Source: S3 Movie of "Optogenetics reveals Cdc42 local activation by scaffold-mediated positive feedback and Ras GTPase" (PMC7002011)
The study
The authors use a light-controlled protein-binding system, together with genetics, in rod-shaped fission yeast (Schizosaccharomyces pombe) to study how activity of the small GTPase Cdc42 is controlled in living cells.

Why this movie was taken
Blue light makes CRY2PHR-mCherry (magenta) bind CIBN, which is anchored at the plasma membrane. Bottom row, OptoQ61L: CRY2PHR-mCherry carries constitutively active Cdc42 (Q61L, lacking its own membrane anchor). Top row, Opto: control without Cdc42. Cells are otherwise wild type. The four column pairs show, left to right, CRIB-3GFP (sensor that binds Cdc42-GTP), Pak1-sfGFP (Cdc42 effector kinase), Scd2-GFP (scaffold protein) and Scd1-3GFP (Cdc42 activator, a GEF). In each pair the left image is GFP, inverted so that dark means more signal, and the right is mCherry. The 488 nm light used to image GFP also activates the system. Some internal blobs and filaments in the Scd1-3GFP images are autofluorescence. Spinning disk confocal, single plane, 30 time points over about 90 s; no clock printed. Scale bars 2 µm.

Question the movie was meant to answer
Does bringing active Cdc42 to the plasma membrane with light change where each of these four proteins is found, and if so where and how soon?

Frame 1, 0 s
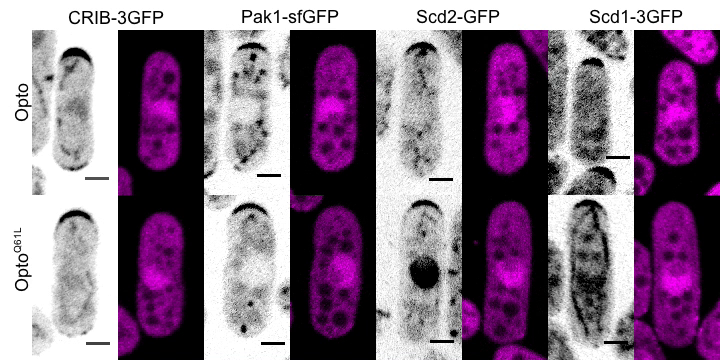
Fission yeast grow at their tips, where Cdc42-GTP marks the growth zone. In other work, the GEF Scd1 loads Cdc42 with GTP, and active Cdc42, its effector Pak1, the scaffold Scd2 and Scd1 can join in one complex (PMC7565336). Such a complex could bring more GEF to existing Cdc42-GTP, a positive feedback. Here light will place active Cdc42 along the membrane, including the sides, to test which partners follow. Q61L cannot efficiently hydrolyse GTP, so Scd1 arriving there would mean the GEF follows its own product.

The cells still have their native polarity: CRIB, Pak1, Scd2 and Scd1 each form a strong cap at one pole in both rows. The CRIB control cell also has a clear, weaker crescent at its opposite pole, so it is partly bipolar. No partner is clearly enriched on the sides; the dark lines along the Scd1 OptoQ61L cell's flanks look like the known autofluorescent filaments. CRY2PHR-mCherry is cytosolic and concentrated in the nucleus, with no membrane rim, so recruitment is not yet visible.

One difference precedes it: Scd2 strongly fills the OptoQ61L nucleus, sparing a zone where CRY2PHR-Q61L is also low, probably the nucleolus, while the control nucleus has less Scd2 than the cytosol. Scd1 is also moderately higher over the OptoQ61L nucleus than over its cytosol, unlike the control. Probably nuclear Q61L already binds Scd2, and Scd2 holds some Scd1. Pak1 shows no such accumulation.

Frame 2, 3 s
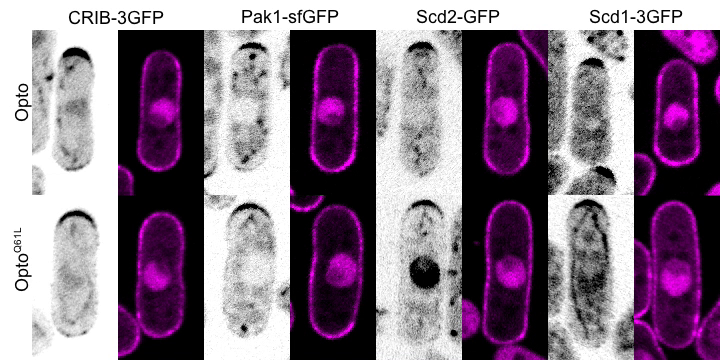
Within one 3 s interval, blue light has switched CRY2PHR into its CIBN-binding state, and the plasma membrane has captured much of the cytosolic pool. In both rows CRY2PHR-mCherry now outlines the whole cell, sides as well as poles, while the cytosol drops to roughly a third to a half. In other work CRY2 fusions reach this membrane with a half-time below 1 s (PMC7565336), so binding can be this fast. The control is recruited too, so the light module does this without Cdc42. The nuclear pool stays bright, probably because it must first leave through nuclear pores.

In OptoQ61L cells, active Cdc42 therefore now lies along flanks that normally have little, and its partners are already beginning to follow. Scd2, Pak1 and CRIB each rise slightly at the side membrane although their cytosolic signal falls, while none rises on the control sides. The gains are small and close to the noise in this one frame, but their direction fits direct capture from the cytosol by Q61L. Scd1 shows no gain. All four caps persist, and Scd2 still fills the OptoQ61L nucleus, where CRY2PHR-Q61L also remains, consistent with retention by Q61L.

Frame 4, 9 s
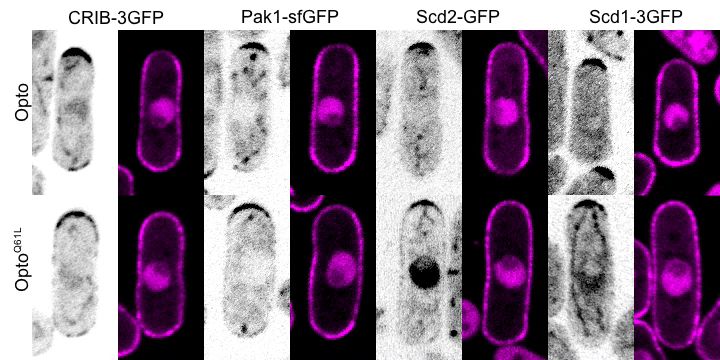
Active Cdc42 on the flanks is drawing its binding partners out of the cytosol. By 9 s, Scd2 forms a thin line along the sides of the OptoQ61L cell, clearest on one side, and CRIB extends past the edges of its cap as weak, patchy signal along the sides. Pak1 also edges the flanks faintly, seen best on the side without an internal filament, while its cytosol dims. The control cells, recruited just as well, show no comparable side rim, so Cdc42-Q61L rather than membrane-bound CRY2 probably causes this. CRIB and Pak1 side signals are still close to the noise.

CRY2PHR-mCherry keeps moving to the membrane more slowly, as the cytosol dims further in both rows. The Scd2 rim rises more slowly than CRY2PHR did, perhaps because the scaffold must find and bind newly placed Q61L, or because some arrives already bound to the later Q61L. Scd2 still fills the nucleus, so that pool has not been released appreciably.

Scd1 remains capped; the lines in its OptoQ61L cell shift between frames and run inside the cell edge, as expected for autofluorescent filaments. GEF recruitment is not yet shown, and all native caps persist.

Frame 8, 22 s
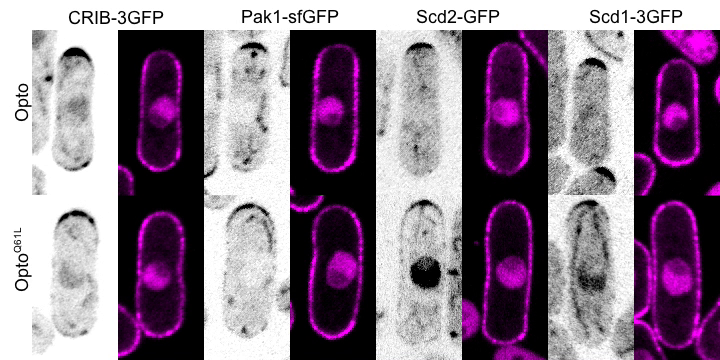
Recruitment to the flanks is building gradually, and Scd2 shows it best: its thin rim along the sides of the OptoQ61L cell persists from frame to frame, while the control stays bare. The scaffold therefore appears to be held by membrane Q61L, not just passing through. Its side signal is already close to levelling off.

The Scd2-filled nucleus stays dense. Its paler upper zone, present since 0 s, matches a zone where CRY2PHR-Q61L is also dim, probably the nucleolus, so it gives no sign that nuclear Scd2 is leaving.

Pak1 strengthens its faint rim on the flanks of the OptoQ61L cell and over both shoulders, so the effector is following membrane Q61L too. A separate dark arc just inside one shoulder does not follow the membrane and is probably an autofluorescent filament. CRIB on the sides remains patchy and has gained little.

The Scd1 cap in OptoQ61L looks weaker than at 9 s, as if GEF were being drawn away. However, it fluctuates, spots on the shoulders at 19 s do not last, and no clear side rim stands apart from the internal filaments. GEF recruitment is still unproven. CRY2PHR recruitment is near its plateau, so the slower rise of Scd2 probably reflects its own binding and supply.

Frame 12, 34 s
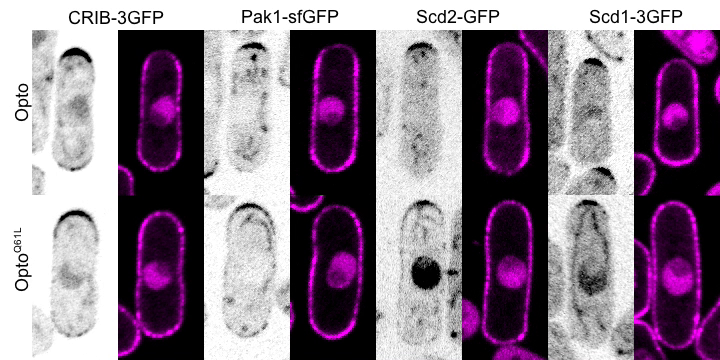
The Cdc42-GTP zone is widening outward from the growing pole. In the OptoQ61L cell, CRIB now runs more continuously from its cap down both shoulders as a tapering rim, while the control cap keeps sharp edges. Pak1 lines both shoulders, distinct from the filament-like arc inside one of them, and now also dots the opposite pole, which had almost none at the start. The effector is therefore probably engaging Q61L around the whole membrane, not only next to the old cap. Shoulders may lead because partners there come from the nearby cap as well as the cytosol, but this is a guess.

Scd2 keeps its thin rim along the sides and has reached its plateau there, while its cap begins to weaken and the control cap does not. Its nucleus remains densely filled.

Scd1 still shows no separable side rim; its cap width fluctuates. As the cytosolic autofluorescence fades, Scd1 stands out over the Q61L-rich part of the nucleus. The control nucleus shows a weaker enrichment, so some nuclear Scd1 is normal; the excess in OptoQ61L may be held by Q61L and Scd2.

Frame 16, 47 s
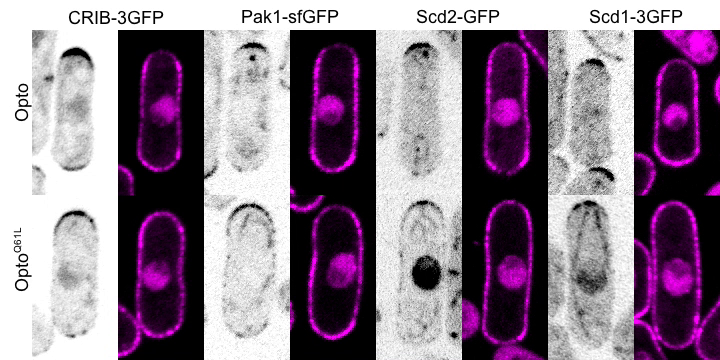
The native growth zone in OptoQ61L is loosening further as its partners spread over the membrane. The CRIB cap is thinner by 47 s and its edges grade into beaded signal down the sides, while the control cap stays thick and compact. Pak1 forms a thin arc over the whole dome and both shoulders and keeps its faint rim on the sides, while its cap has lost about a third of its signal, more than the control's. The Scd2 cap is down by about a fifth, whereas the control cap is almost unchanged, and its side rim persists. Membrane Q61L is probably competing with the cap for limited pools of these proteins. Bleaching contributes to the dimming of Pak1, but cannot explain the Scd2 difference and would not broaden a cap.

Scd1 gives a suggestive change: its compact cap becomes broader and patchy from 43 s, with signal on one shoulder, and by 47 s a faint edge there lies outside the filaments. The GEF may be starting to follow Q61L. However, its cap has fluctuated before, the control cap also weakens by 47 s, and no continuous side rim is resolved, so recruitment remains tentative.

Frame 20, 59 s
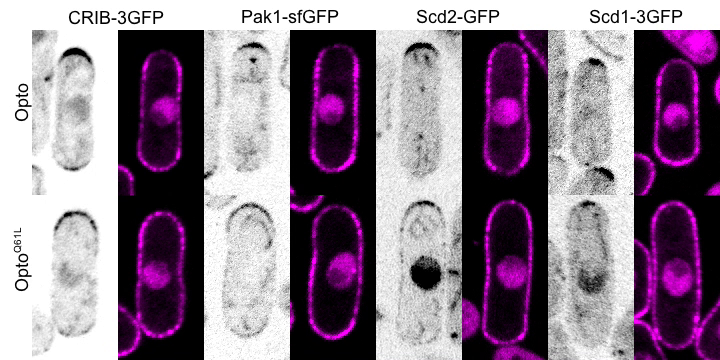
On the sides, the spread of Cdc42 partners is now being maintained rather than extended, but the old growth zone keeps losing them. CRY2PHR-Q61L stays along the whole membrane, and the OptoQ61L CRIB cap breaks into patches that grade into beaded shoulders, while the control cap stays thick and continuous. Q61L thus still appears to compete with the native growth zone for the sensor. Pak1 and Scd2 keep faint side rims without clear gain. The Pak1 arc over the dome is dimming about twice as much as the control cap, so the pole is becoming less distinct from the rest of the membrane. Supply of free protein probably limits further spread.

The Scd2-filled nucleus stays dense apart from its probable nucleolus, so it is not visibly supplying the membrane.

Scd1 weakens its earlier hint of recruitment: the shoulder signal at 47 s does not persist, and by 59 s its cap is narrow again, as in the control. As the internal filaments fade, a faint edge remains along one side, and nuclear Scd1 signal persists, so filaments alone are unlikely to explain the latter. Side recruitment of the GEF remains tentative.

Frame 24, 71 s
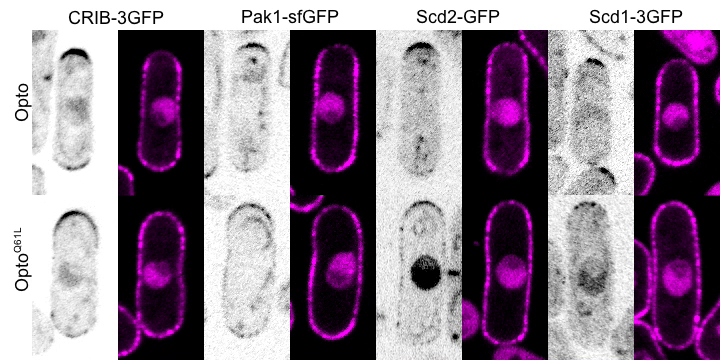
The GEF Scd1 now gives its best sign so far of spreading beyond the native growth zone. In OptoQ61L its compact cap breaks into beads from 65 s, and by 71 s the beads span the dome with no dense centre; the cap is down by about a third, roughly twice the control's loss. Spots also appear on both shoulders, and one, at the membrane well past the cap, holds its place at 65 and 68 s. The control cap fades but stays compact, with almost no such side spots. Scd1 is probably redistributing toward membrane Q61L, perhaps bridged by Scd2, as positive feedback would predict. Individual spots come and go, however, and there is no continuous side rim, so this supports recruitment near the pole better than along the sides.

Scd2 keeps its faint side rim, and its OptoQ61L cap is thin and beaded while the control cap stays thick.

CRIB re-forms a continuous cap tapering onto the shoulders by 71 s, so its patchiness at 59 s was a fluctuation, not progressive breakup. Pak1 keeps its broad arc, but the pole has now lost about half its signal while the sides have not dimmed, so its distribution around the cell is flattening.

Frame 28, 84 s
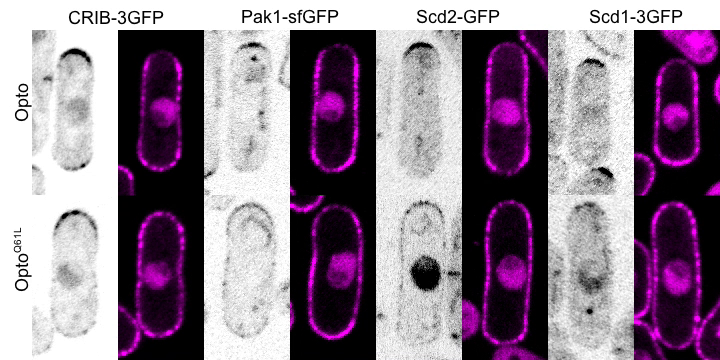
On the sides the redistributed polarity module is near a steady state, while the old pole still loses partners. In OptoQ61L, the Scd2 cap stays thin and beaded across the dome and shoulders and is down by more than a third, with its faint side rim unchanged, while the control cap remains compact and almost as strong as at 0 s. The Pak1 arc is broad and weak, having lost more than half of its polar signal, more than the control, while its sides hold. CRIB still tapers onto both shoulders and its cap no longer weakens. Exchange between the cap and membrane Q61L, limited by protein supply, would explain this; bleaching adds to the Pak1 loss.

Scd1 remains beaded over the dome. Its spots rearrange, reaching one shoulder at 78 s and gathering centrally at 81 s, before the arc thins by 84 s. The control keeps a compact cap throughout, which supports GEF spreading around the pole, but the sides still lack a clear continuous rim.

The Scd2-filled nucleus is still dense except over its probable nucleolus, so nuclear Q61L keeps its hold on the scaffold.

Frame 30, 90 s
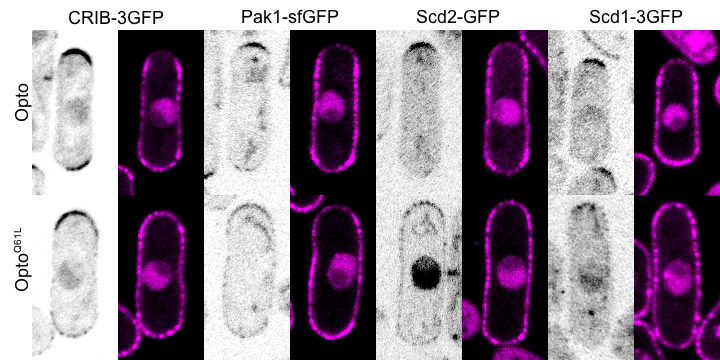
Side recruitment in OptoQ61L has levelled off, but the poles have not reached balance. The Scd2 dome is thin and beaded, down by nearly half while the control cap is almost unchanged, and its faint side rim persists. The Pak1 arc is weak, yet its sides remain slightly stronger than before light although the control sides dimmed. CRIB re-forms a continuous cap tapering onto a shoulder by 90 s, after looking patchy at 84 and 87 s.

Scd1 in OptoQ61L again shifts its beads, from separate spots over the dome at 87 s toward one side at 90 s. However, a neighbouring control cell's dense Scd1 cap also turns beaded and extends along its shoulder by 90 s. Beading therefore cannot by itself indicate Q61L-driven GEF spreading, as I argued earlier; native cap dynamics and fading can produce it. Side recruitment of Scd1 remains unproven in this single plane.

The control's opposite pole has a more continuous CRIB crescent again; it has waxed and waned since 0 s, probably reflecting normal Cdc42 fluctuation at the tips. Over the movie, Scd2 gives the clearest side recruitment. Pak1 and CRIB reach the sides more weakly and are strongest over the shoulders.

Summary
Fission yeast concentrate Cdc42-GTP at growing poles. In other work, the GEF Scd1 makes Cdc42-GTP, which binds Pak1 and the scaffold Scd2; Scd2 can bring Scd1 back, closing a positive feedback. At 0 s all four proteins form polar caps in both rows, and CRY2PHR is cytosolic and nuclear. By 3 s light has brought much of the cytosolic CRY2PHR to the whole membrane, with or without Cdc42-Q61L, while nuclear CRY2PHR stays bright. Only with Q61L do partners follow. Scd2, Pak1 and CRIB begin to rise on the sides by 3 s; the Scd2 rim is about halfway up at 6–9 s and levels off near 30 s. CRIB and Pak1 line the shoulders by 34 s, and Pak1 also reaches the opposite pole. Meanwhile the old caps lose protein: by 90 s the Scd2 cap is down by nearly half and the control's hardly at all, and Pak1 falls by about 60% against about a third in the control. Membrane Q61L probably competes for limited pools; bleaching contributes to the Pak1 loss. Scd1 beads over the dome at 65–90 s, without a continuous side rim.

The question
Partly answered. Membrane Q61L relocalises Scd2 most clearly: its side signal starts rising by 3 s, is a visible rim by 9 s and remains at 90 s, absent from the control. Pak1 and CRIB also rise on the sides from 3 s, more weakly; Pak1 is a visible thin edge by 9–22 s, and CRIB is mainly patchy, with tapering shoulders from 34 s. Scd1 is unresolved: its side profile matches the control, although brief spots on the shoulders, notably at 65–74 s, suggest spreading. Filaments, noise and beading in a neighbouring control cell prevent a conclusion. In related work, averaging many cells showed weak Scd1 foci on the sides that needed Scd2, after recruitment of Cdc42 that was not GTP-locked (PMC7565336). One main cell per condition gives no reliable rates; averaged side profiles from many cells would.

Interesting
First, Scd2 fills the OptoQ61L nucleus before light and stays there to 90 s, sparing only a probable nucleolus where CRY2PHR-Q61L is also low, while the control nucleus has little. Nuclear Q61L probably retains Scd2, so the nucleus may sequester scaffold from the membrane. I am confident of the difference, less of the cause. Test a Scd2 mutant unable to bind Cdc42, or add a nuclear export signal to CRY2PHR-Q61L.

Second, Scd1 is enriched in the OptoQ61L nucleus, about 1.5-fold over cytosol at 0 s and 2.5–3-fold at 47–71 s as autofluorescence fades; the control reaches only about 1.5. In the paper's scd2Δ movie the OptoQ61L and control nuclei are nearly alike (about 1.6 and 1.4), so Scd2 probably links Scd1 to nuclear Q61L without a membrane. I am moderately confident, with one cell per condition. Test many cells, plus untagged Scd1 for autofluorescence.

Third, membrane CRY2PHR is beaded in both rows soon after recruitment, and the pattern largely stays in place from frame to frame, sharpening by 90 s only in some cells, so noise does not explain it. On one side of the OptoQ61L cells, Scd2 and Pak1 beads tend to match CRY2PHR beads. Light-induced CRY2 clustering, or exclusion from membrane contacted by ER, could cause this; in related work Scd2 foci coincide with CRY2-Cdc42 clusters (PMC7565336). Test with less clustering-prone CRY2, an ER marker and cells lacking ER–plasma membrane tethers.

